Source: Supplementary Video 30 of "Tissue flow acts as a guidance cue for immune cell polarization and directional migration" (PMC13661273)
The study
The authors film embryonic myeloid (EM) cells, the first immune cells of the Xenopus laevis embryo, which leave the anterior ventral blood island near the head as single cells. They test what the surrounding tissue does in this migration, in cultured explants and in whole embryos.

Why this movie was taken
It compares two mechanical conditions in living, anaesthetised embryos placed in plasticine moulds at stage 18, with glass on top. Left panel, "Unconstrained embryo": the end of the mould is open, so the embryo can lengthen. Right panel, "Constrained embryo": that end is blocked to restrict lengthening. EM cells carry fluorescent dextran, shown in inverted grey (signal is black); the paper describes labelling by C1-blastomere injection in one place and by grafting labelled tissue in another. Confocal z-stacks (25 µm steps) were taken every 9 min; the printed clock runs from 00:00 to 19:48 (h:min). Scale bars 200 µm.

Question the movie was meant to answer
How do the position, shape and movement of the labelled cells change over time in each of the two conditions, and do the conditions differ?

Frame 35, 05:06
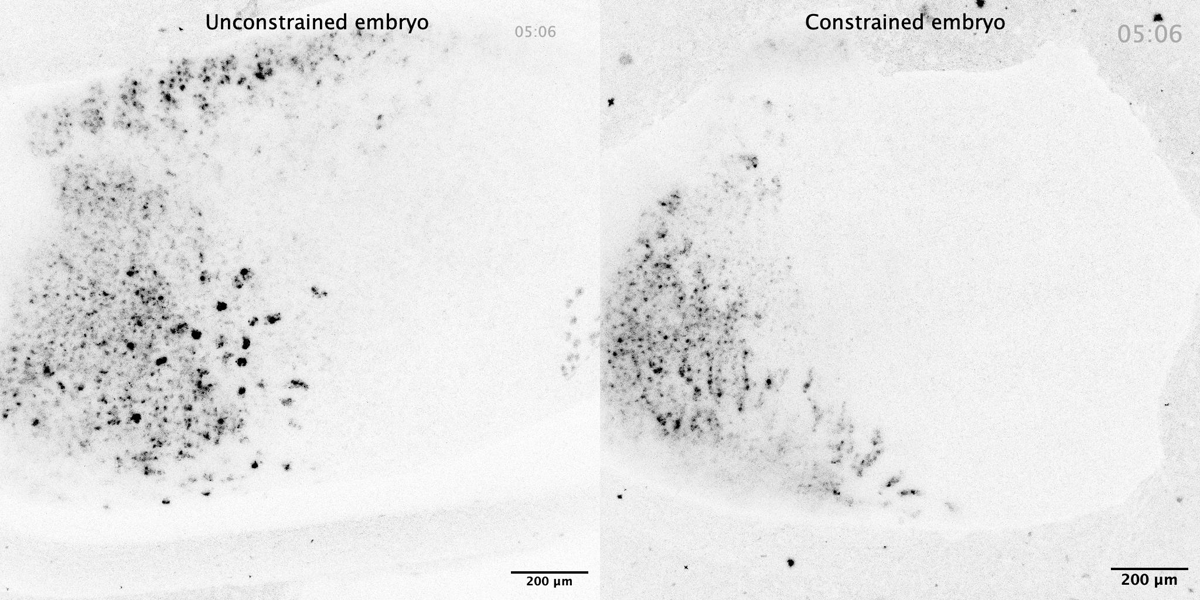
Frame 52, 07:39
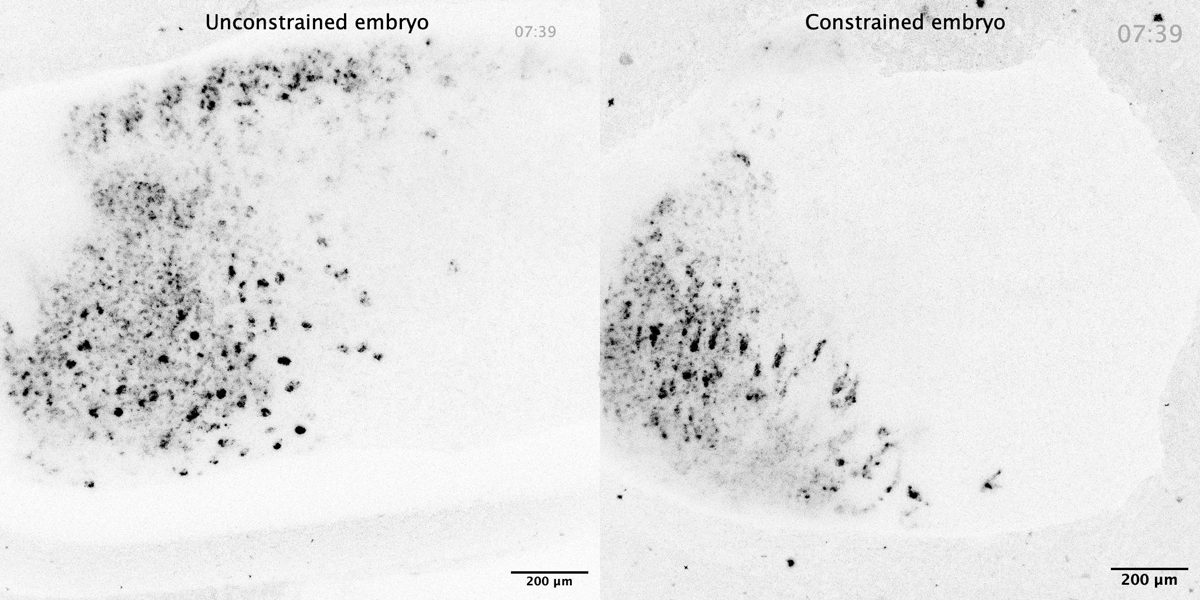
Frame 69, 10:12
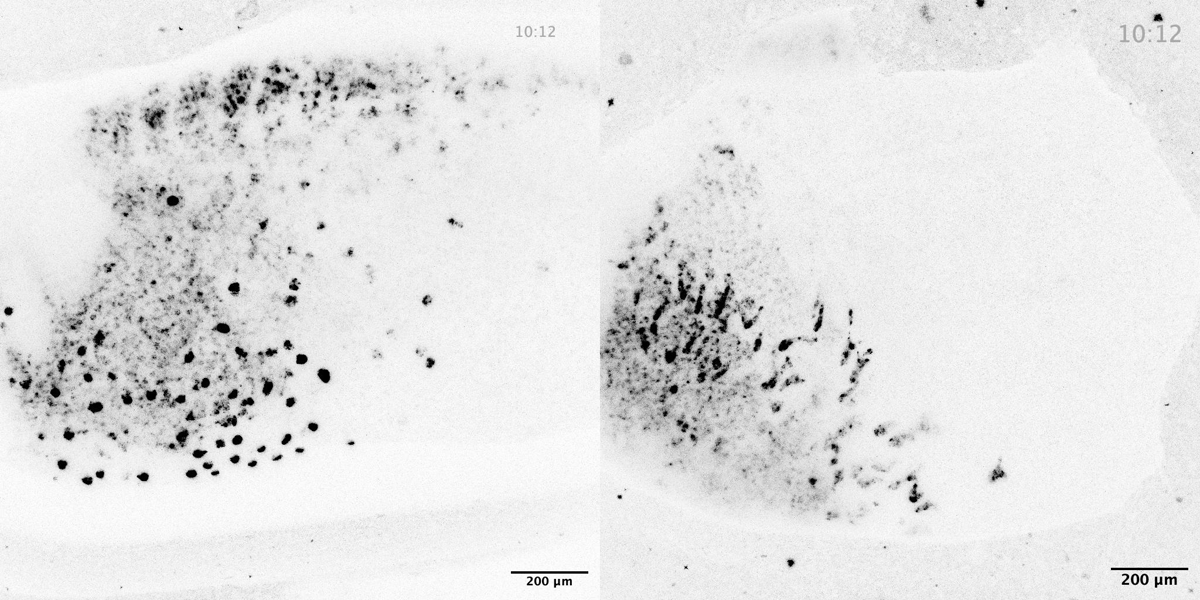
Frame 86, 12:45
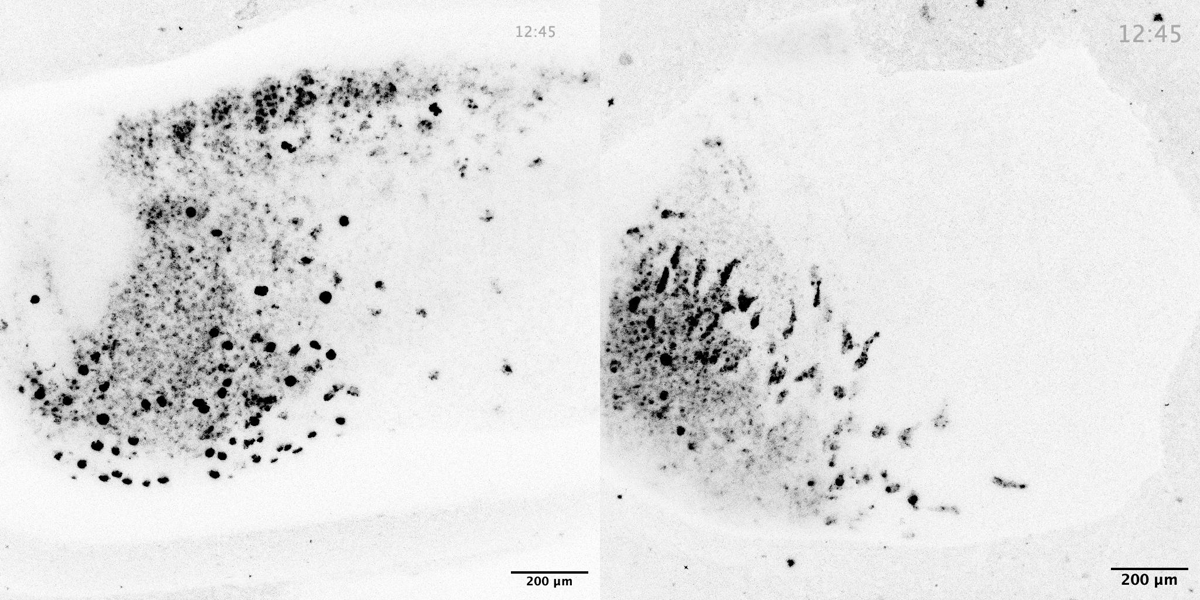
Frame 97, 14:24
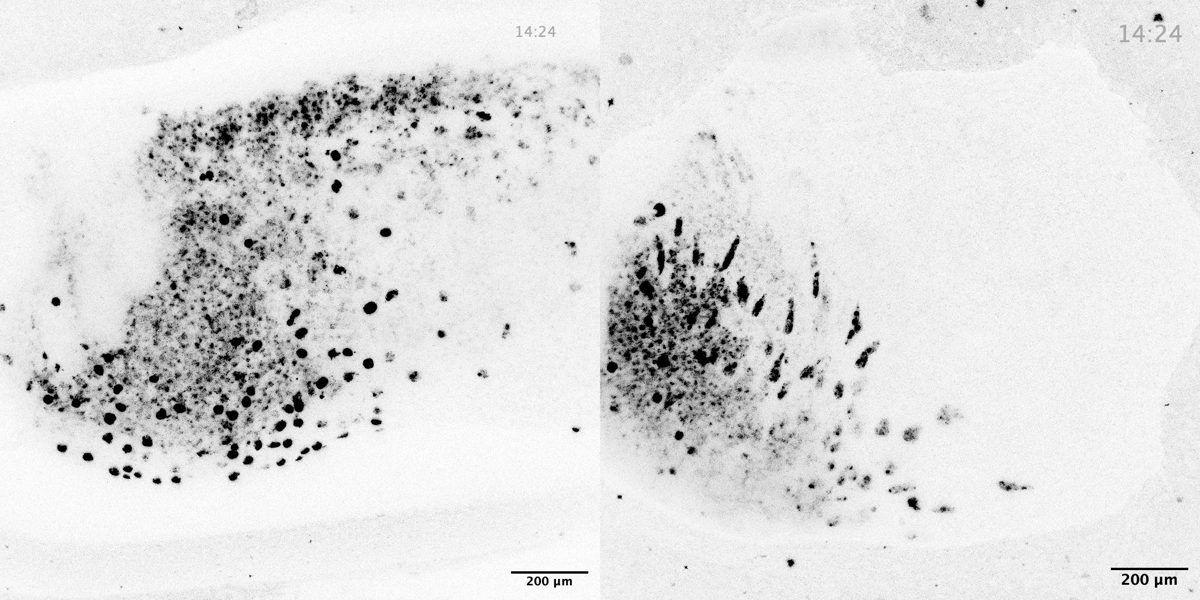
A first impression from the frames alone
Confined cells stack in dorsoventral files at a few fixed axial levels, as if sharing tracks. Seen: the elongated cells are parallel and also repeatedly sit at the same axial levels. By about frames 102-133, two or more columns contain several strongly labelled cells one above another, with faint streaky label between them. Axial gaps between columns stay nearly clear, and the outermost column never crosses the next gap toward the blocked end. Known: in vertebrate embryos, migrating cells can follow segment borders, matrix fibres or tissue clefts. Inference: confinement may compress the flank into dorsoventral folds or fibre tracks that guide cells across the axis, so the cells would be channelled rather than simply slowed. The notes report alignment but not repeated occupancy of the same levels. The faint label between cells could be out-of-focus followers or material left along a track.

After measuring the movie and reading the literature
Confined immune cells: apparent shared tracks not supported
In one blocked frog embryo the immune cells do become elongated and roughly parallel across the body axis, but stacking at the same head-to-tail level was no more common than chance, and the clearest pair lined up late by moving sideways toward each other.

Embryonic myeloid cells are the first immune cells of the frog embryo. The reader proposed that, when lengthening is blocked, they stack in dorsoventral files at fixed axial levels, as if sharing tracks.

First, what could not be tested. There is no marker for matrix, somites or host membranes, so no structure under the cells can be seen. This is one embryo. The second constrained embryo (Video 31) gave only 8 measurable cells. Figure images were unavailable.

Elongation and orientation are real. Flank cells are about three times longer than wide at frame 61 and about twice after frame 101, and their median angle to the dorsoventral axis falls to 12 degrees by frame 121.

Repeated levels are not supported. Cells stacked at the same level were no more frequent than after axial jitter at 0 of 8 time points (4-9 pairs against 4.6-9.6), also with faint objects included. Gaps and spacing were chance-like. Artificial tight columns were detected, but loose, close-spaced ones often were not. Path reuse was 2 of 36 eligible track pairs against 3.8 expected; this test reliably detects only widely spaced columns.

One result points the other way: around frames 93-102, files tilted by 15 degrees exceed chance (15 pairs against 9.4, p=0.034). Allowing for the angles searched, p is 0.12-0.27, and the excess disappears by frame 118. I do not count it as evidence of tracks, but it is not excluded.

The best examples have ordinary explanations. The outer stack is two cells that were 47 um apart axially at frame 85 and converged later. The x~820 stack is one bright leader with thin or faint neighbours spread over 39 um. Of 9 dorsally moving track segments, 5 wander 12-23 px axially while 4 stay within 10 px. More ventral cells lie beyond the supposed boundary.

Faint speckles diverge dorsally and ventrally late in the movie. Cell motion correlates with theirs (r=0.76), but mostly through the shared gradient: the remaining correlation is 0.32, p=0.07. Carriage by stretching tissue is therefore a possibility, not a finding.

The source paper reports arrest and protrusion loss; the passages read mention no files, nor does the peer review file. Related work covers fly laminin trails and confinement-driven alignment.

Verdict: parallel elongation is real; shared tracks are not supported.

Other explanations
1. Shared tracks (folds, clefts, fibres), about 10%. For: shared orientation, the transient tilted excess, some straight tracks. Against: null stacking, gap, periodicity and path tests; late convergence of the x~858 pair. Loose, close-spaced, tilted or curved tracks are not excluded.
2. Passive alignment or carriage by dorsoventral tissue stretch, about 30%, compatible with chance stacking. For: faint speckles move dorsally in the upper flank and ventrally in the lower flank over frames 97-133 (about -28 to +10 px), and cell displacement correlates with local speckle displacement (r=0.76, n=23). Against: after removing the shared dorsoventral gradient r falls to 0.32, p=0.07; residual motion is 9.5 of 13.1 px; cells were elongated earlier while protruding; the speckle layer is unknown.
3. For the x~820 streak alone: out-of-focus follower or left material, about 50%. Contrast appears only as the leader arrives (frames 47-63), though that window includes the leader, and a weak residue of 3-11 units remains behind it. Elsewhere, near x 700-790, faint speckles predate the bright cells.
4. Fragment detections of one cell would inflate stacking; no excess was found anyway.

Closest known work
PMC13661273 (opened, passages): same movie; arrest and flow guidance, not files. PMC5695906 (opened, passages): fly hemocytes lay down laminin in track-like arrays; there matrix is labelled and tested, here only dextran. PMC11234378 (opened, passages): confinement aligns spindle-shaped cells in the fly amnioserosa, an epithelium rather than isolated migrating cells. PMC8115330 (abstract only): zebrafish macrophage shapes during migration. Nothing is left as new for the track claim.

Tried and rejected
Dorsoventral pair tests across windows, size cut-offs, regions and frames: no excess. Tilted files: excess at 15 deg only around frames 93-102, not significant after angle correction. Gap and periodicity tests: null; best periods vary (16, 27, 44-48 px), so no somite-like spacing. Path reuse: null, with moderate power only (an earlier attempt, a check, returned nothing). Tissue carriage: largely a shared gradient, local coupling p=0.07. Video 31: only 8 cells found.

